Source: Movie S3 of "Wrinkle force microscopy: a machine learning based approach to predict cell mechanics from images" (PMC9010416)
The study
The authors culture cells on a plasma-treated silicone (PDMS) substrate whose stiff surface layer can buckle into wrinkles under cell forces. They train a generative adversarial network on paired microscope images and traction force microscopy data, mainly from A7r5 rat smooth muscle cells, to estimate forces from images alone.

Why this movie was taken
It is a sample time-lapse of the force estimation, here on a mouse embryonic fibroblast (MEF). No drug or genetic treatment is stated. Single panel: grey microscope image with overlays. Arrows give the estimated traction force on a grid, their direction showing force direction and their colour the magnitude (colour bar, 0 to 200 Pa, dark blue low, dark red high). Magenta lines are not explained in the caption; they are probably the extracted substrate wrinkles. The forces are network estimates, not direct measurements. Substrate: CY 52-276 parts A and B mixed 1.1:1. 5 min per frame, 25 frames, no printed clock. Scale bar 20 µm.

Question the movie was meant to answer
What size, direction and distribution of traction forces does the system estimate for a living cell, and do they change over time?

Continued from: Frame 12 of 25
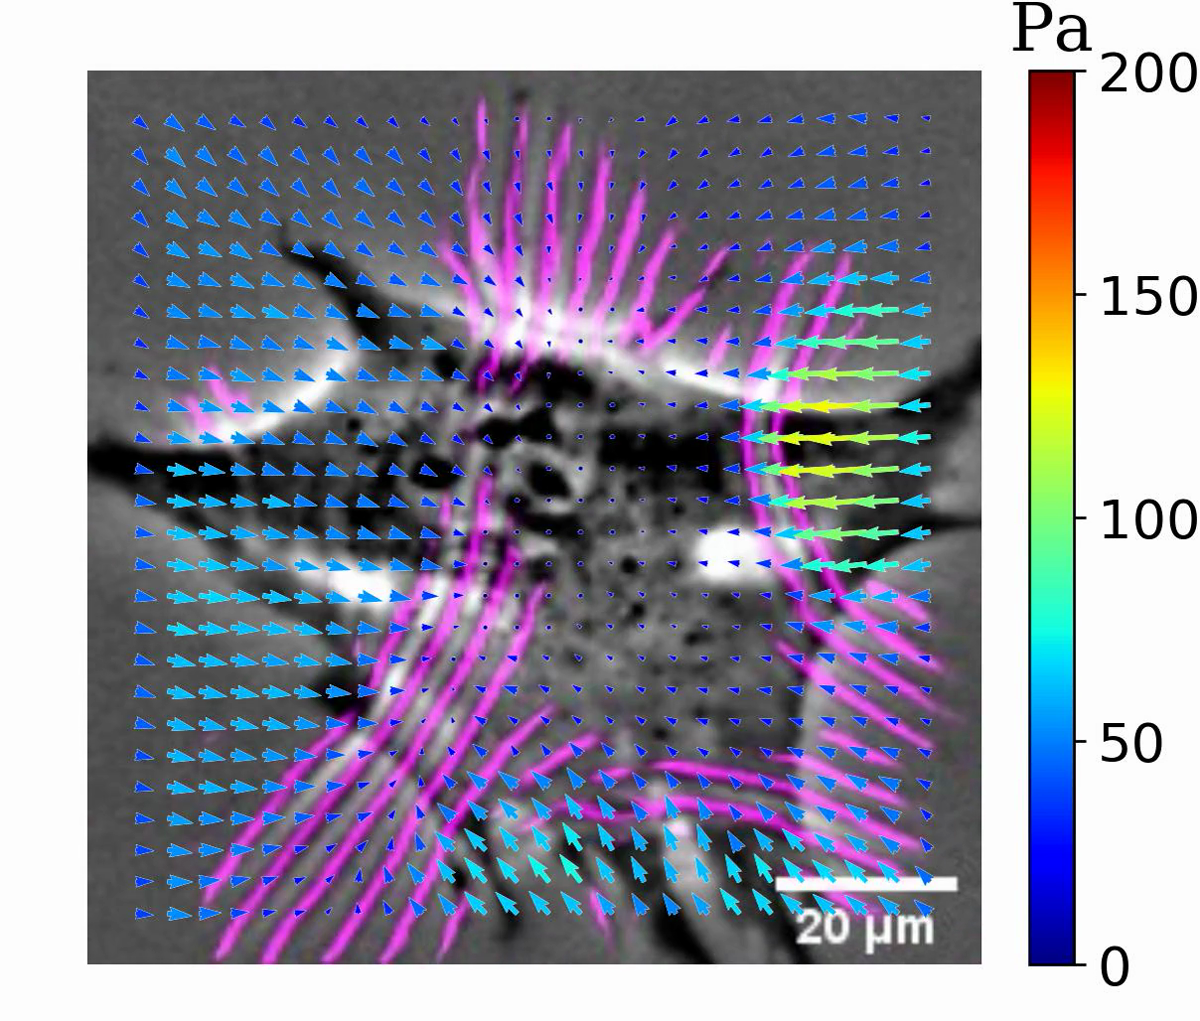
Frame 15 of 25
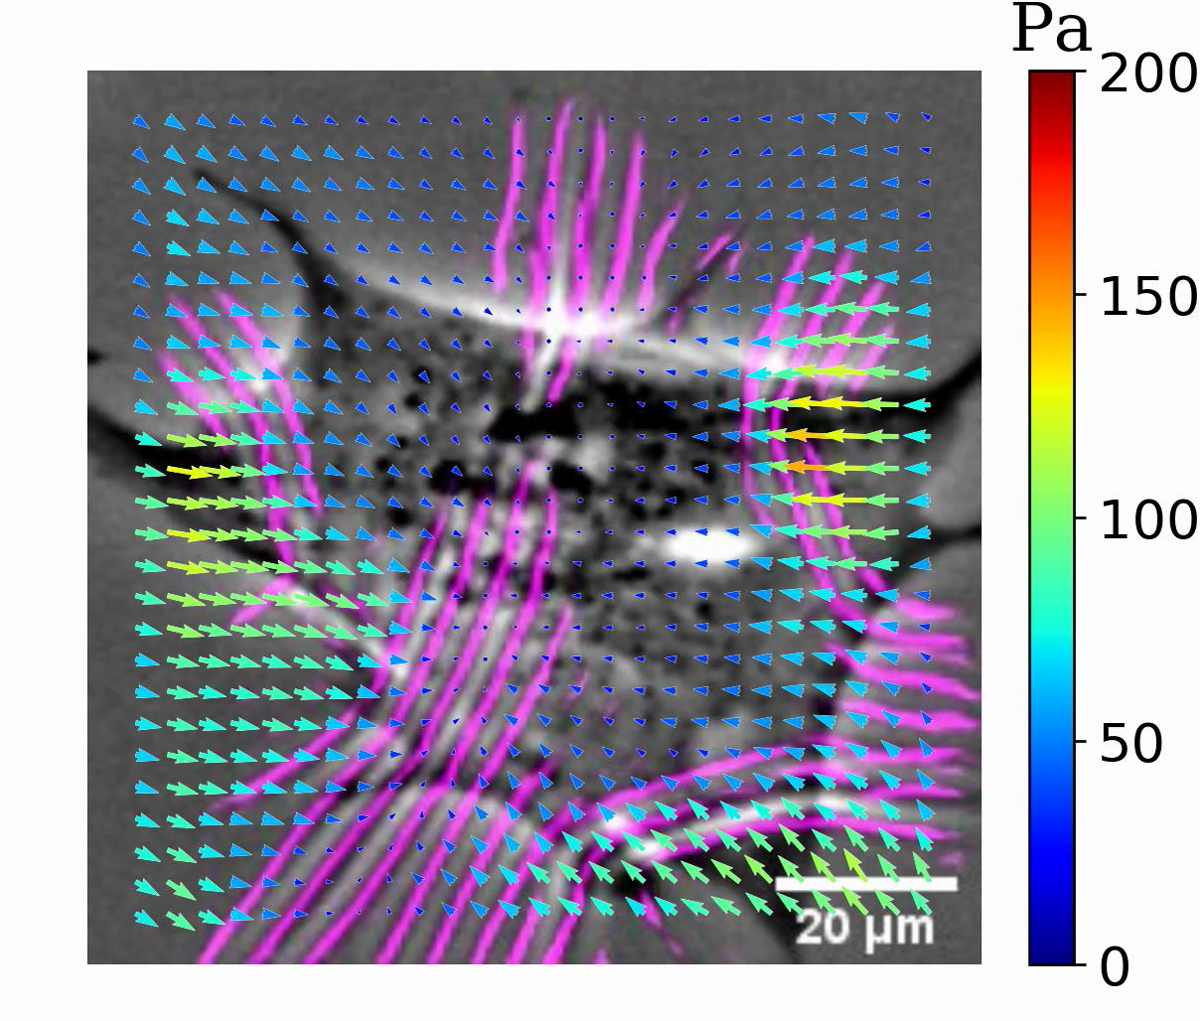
The fibroblast now pulls strongly through all three anchors, supporting the idea that sharing load lets it contract without recoiling. The build-up is staggered. Traction at the lower lobe and the broad arm climbs together first, to roughly 110 and 100 Pa, while the side arm dips from about 130 to 90 Pa. Within the next five minutes the side arm rebounds to about 140 Pa, the broad arm reaches about 135 Pa and the lobe about 120 Pa, and all three sites then remain above roughly 110 Pa. New wrinkles across the base of the broad arm show that it has become a strong anchor again.

The cell keeps flattening as it pulls: halos beside the broad arm fade, granules spread into that side, and the upper strand lengthens outward by roughly 11 µm while thinning. Firmer spreading probably allows adhesions to grow and stress fibres to bear more tension, though either could drive the other. The dip and surge at the side arm suggest myosin tension or adhesion load is redistributed within minutes, but some of this may be frame-to-frame variation in the network's estimate.

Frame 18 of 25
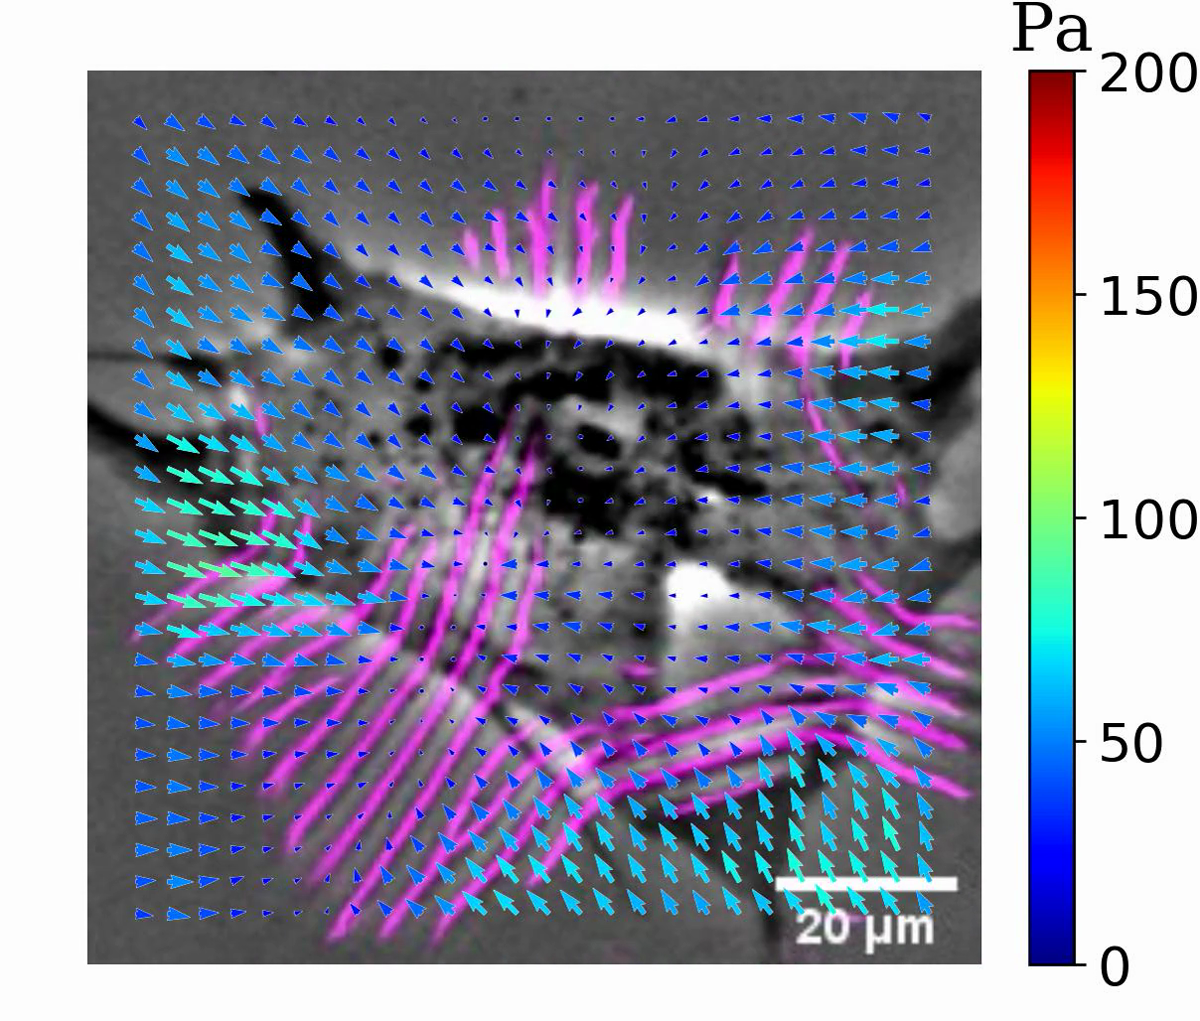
The fibroblast cannot sustain its high tension and lets part of it go while all three anchors stay loaded. Estimated traction falls most at the side arm, from about 145 to 90 Pa within five minutes and then to roughly 70 Pa, as wrinkles at its base thin out. The lobe drops at once from about 115 to 80 Pa and then holds, while the broad arm declines step by step to about 90 Pa and the wrinkles across its base nearly vanish. Sharing load among three sites therefore did not by itself preserve strong pulling.

Retraction starts at the margins between anchors. The lobe's edge facing the broad arm draws in and straightens, then a bright-edged notch opens between lobe and side arm and deepens over ten minutes. The upper strand shortens by about 6 µm and thickens, the upper halo brightens, and granules crowd the central body, suggesting local thickening. Adhesions probably weakened under load, though reduced myosin activity could also lower traction. The oblique wrinkles between lobe and broad arm persist, so, unlike the earlier collapse, the release is partial.

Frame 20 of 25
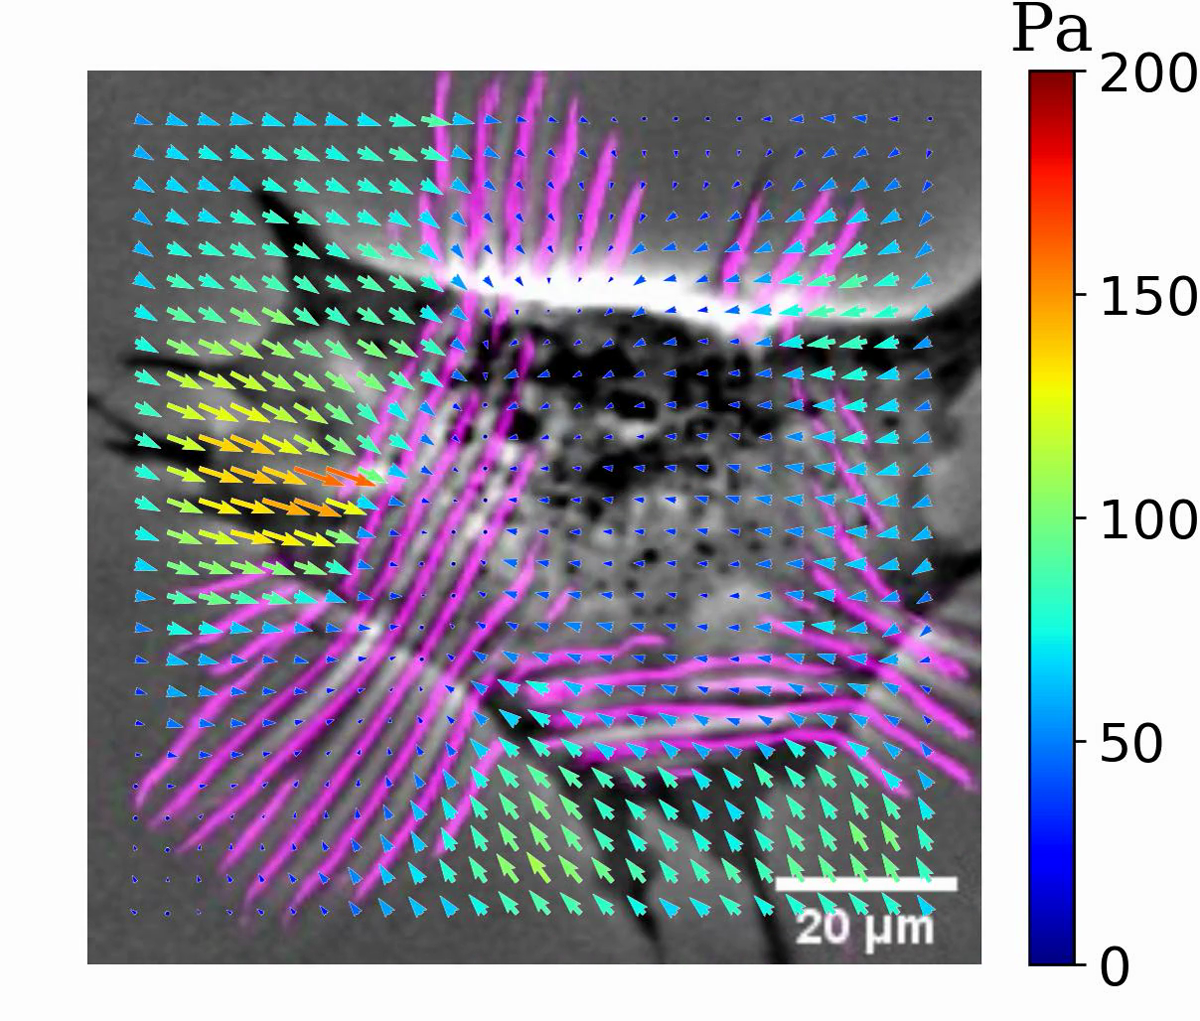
The fibroblast recovers its tension within ten minutes, so the drop was another transient release. Recovery is again staggered. The lower lobe rises fastest, from about 80 to 115 Pa in five minutes, then holds. The broad arm climbs from about 90 to 105 and then roughly 160 Pa, the highest estimate noted so far, as wrinkles lengthen and multiply across its base. The side arm lags, easing slightly to about 65 Pa before reaching about 90 Pa in the second interval.

Respreading accompanies this pull. The notch between lobe and side arm shrinks and then fills with a flat, granule-containing sheet, probably through renewed actin-driven protrusion and adhesion. On the opposite side, granules withdraw from the broad arm's base and a pale concavity appears to reopen beside the thinning upper strand. Load there may therefore be concentrating on fewer adhesions, recalling the slip after the previous surge, though no detachment is visible.

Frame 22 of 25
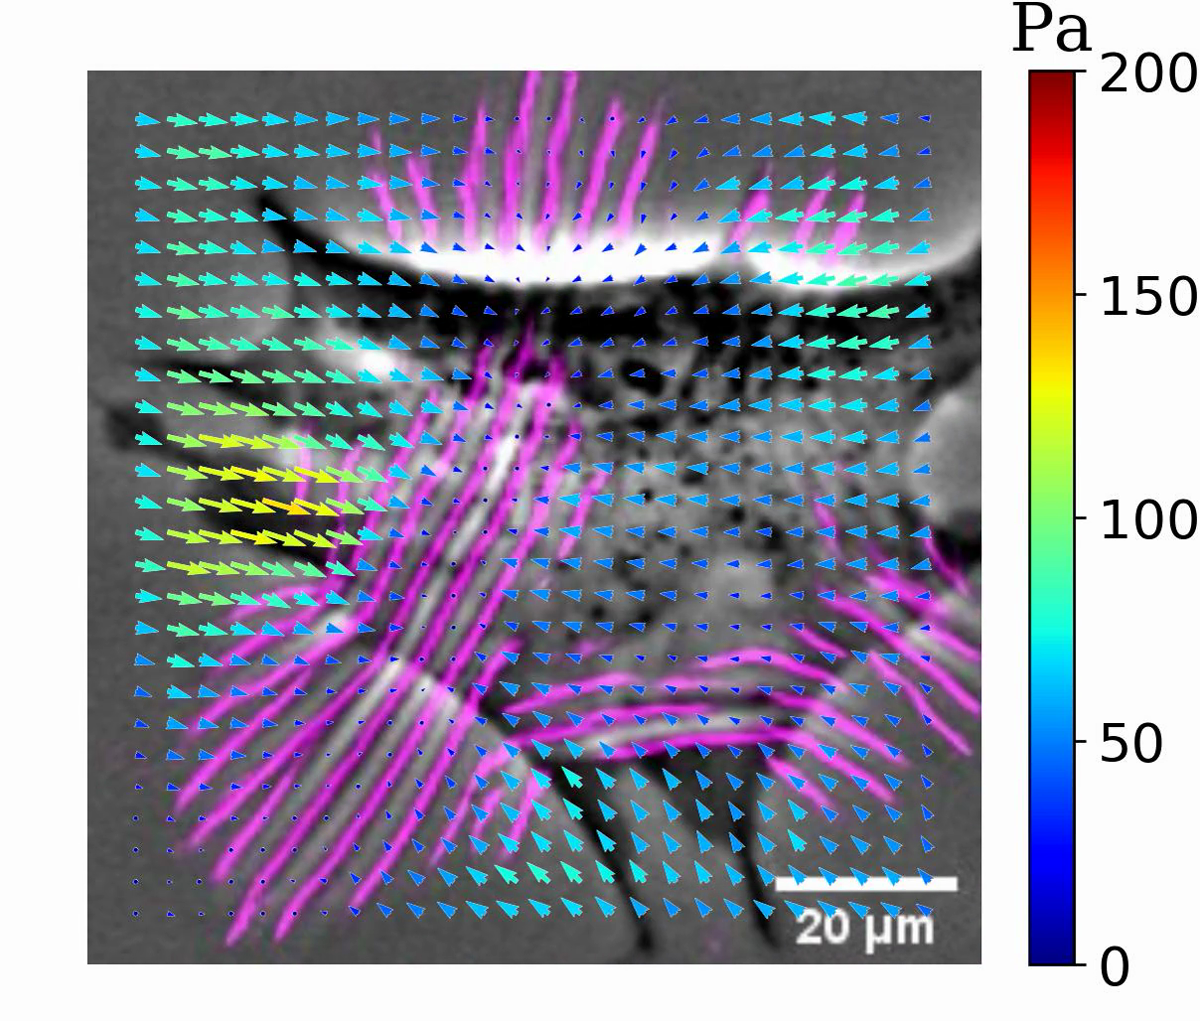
The fibroblast eases off its peak tension without a slip, and again the anchors change out of step. Estimated traction at the lower lobe falls first, from about 110 to 75–80 Pa within five minutes, then holds. The broad arm declines gradually to about 135 Pa, while the side arm stays near 90–100 Pa, so the load is again mainly along the long axis. Most wrinkles persist, so this is a modest redistribution that probably reflects changing myosin tension or adhesion load.

The body flattens, as its dark granules disperse toward the side arm and its upper margin there moves out by about 5–6 µm. That margin becomes a smooth, taut-looking arc continuous with the thickening upper strand, a shape typical of a contractile actin cable between anchors. The concavity beside the strand is now clearly open and halo-rimmed, and a fine process at the broad arm's tip shortens to a blunt stub. These suggest local adhesion loss, although the arm itself holds.

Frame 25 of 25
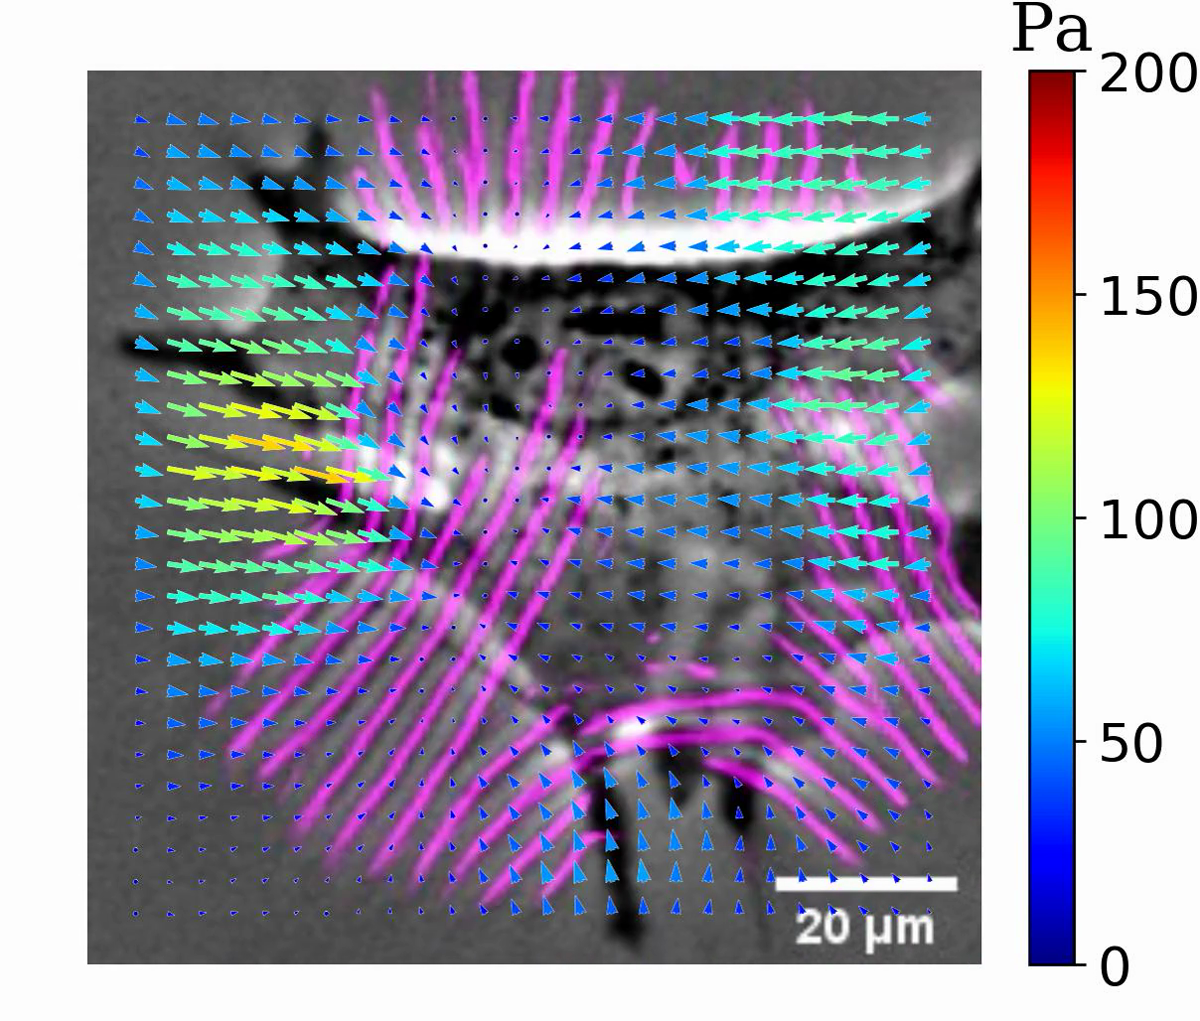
The fibroblast concentrates its pull along the long axis again while the load on the lower lobe eases. Estimated traction at the broad arm jumps from about 135 to roughly 185 Pa within five minutes, the highest noted, then falls through about 160 to 140 Pa by the end. The side arm peaks later, near 110 Pa, and finishes around 90–95 Pa, with new wrinkles across its base. The easing before this was therefore only a pause.

The lobe falls from about 80 to 55 Pa, and its pull turns more directly toward the body. Its process nearer the side arm retracts to a stub and leaves a thin strand, probably a retraction fibre, consistent with adhesions being lost there. The other process stays extended and wrinkles persist across the lobe's base, so this anchor is weakened but still holds. The broad arm's tip narrows and withdraws after the surge, whereas the upper strand thickens and branches, suggesting that anchorage is being renewed beside a failing site.

Over two hours, the estimates describe fluctuating, directional tension, probably set by myosin activity and adhesion turnover, though these were not measured.

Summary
This fibroblast pulls inward on anchors at its margin, and the silicone skin buckles across the main contraction axes. Actomyosin and adhesions probably generate and transmit the pull, but are unlabelled. The cell began spread, with peak estimates near 50 Pa. It redirected its pull within 15 min; at 20 min its far edge recoiled and the wrinkles largely vanished, with tractions falling to about 20 Pa. By 25 min new wrinkles had formed along an oblique axis as the lower lobe extended; these remained to the end. At 30 min the broad arm reached about 140–150 Pa, and load then passed to the side arm. Grip on the broad arm partly slipped at 45 min. By 55 min the lobe had become a third anchor, and all three exceeded 110 Pa by 65–70 min. Tension eased to 85 min, recovered by 95 min and peaked near 185 Pa at the broad arm at about 110 min. At 120 min the long axis dominated while the lobe pulled less and one of its two processes had retracted.

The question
The movie answers this partly. It clearly shows that the estimates change over time: local peaks rise from about 50 Pa (frame 1), through a trough near 20 Pa (frame 5), to about 185 Pa (frame 23), finishing near 140 Pa (frame 25). Arrows point mostly inward, are strongest near anchors and fade where opposing pulls meet beneath the body, although late in the movie (frame 23) arrows of 70–85 Pa extend under part of it. The strongest pull shifts from frame 1 to oblique (frame 6), then to three anchors (frames 12 and 18) and back to the long axis (frame 25). Wrinkle and shape changes support these shifts, but the oblique wrinkles persist throughout, so axes are added more than exchanged. Absolute values remain unverified: there is no measured traction here, parts of the cell leave the field, and arrows cover cell-free silicone. One cell cannot show what is typical.

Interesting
1. *Recoil, then stronger pulling (20–30 min).* Unloading may have freed the cell to build better-placed adhesions, or activated RhoA and myosin. In fibrosarcoma cells, high RhoA-GTP precedes retractions and changes in Rac1-GTP precede similar changes in local traction (PMC8942371). The sequence here is clear; its cause is uncertain. Image paxillin with RhoA and Rac1 sensors while cutting one anchor by laser, with and without ROCK inhibition.

2. *Anchors load out of step.* The lobe and broad arm rose while the side arm dipped (60 min), and the side arm lagged again in the later recovery (90–95 min). Local adhesion maturation or myosin redistribution could explain this. My confidence is moderate, because network variation could mimic it. Compare with simultaneous bead-based traction microscopy at shorter intervals, covering the whole cell and labelling myosin and vinculin.

3. *A taut concave edge between anchors.* By 120 min, a smooth, halo-bordered arc spans the upper strand and side arm, flanked by wrinkles on bare silicone. It may be a contractile actin cable sharing load between them. The shape is clear, the cable a guess: in U2OS cells such arcs carry myosin II, but inward-curved arcs can form even without myosin IIA (PMC8391736). Label F-actin and myosin, then sever the arc and measure recoil and traction at both ends.

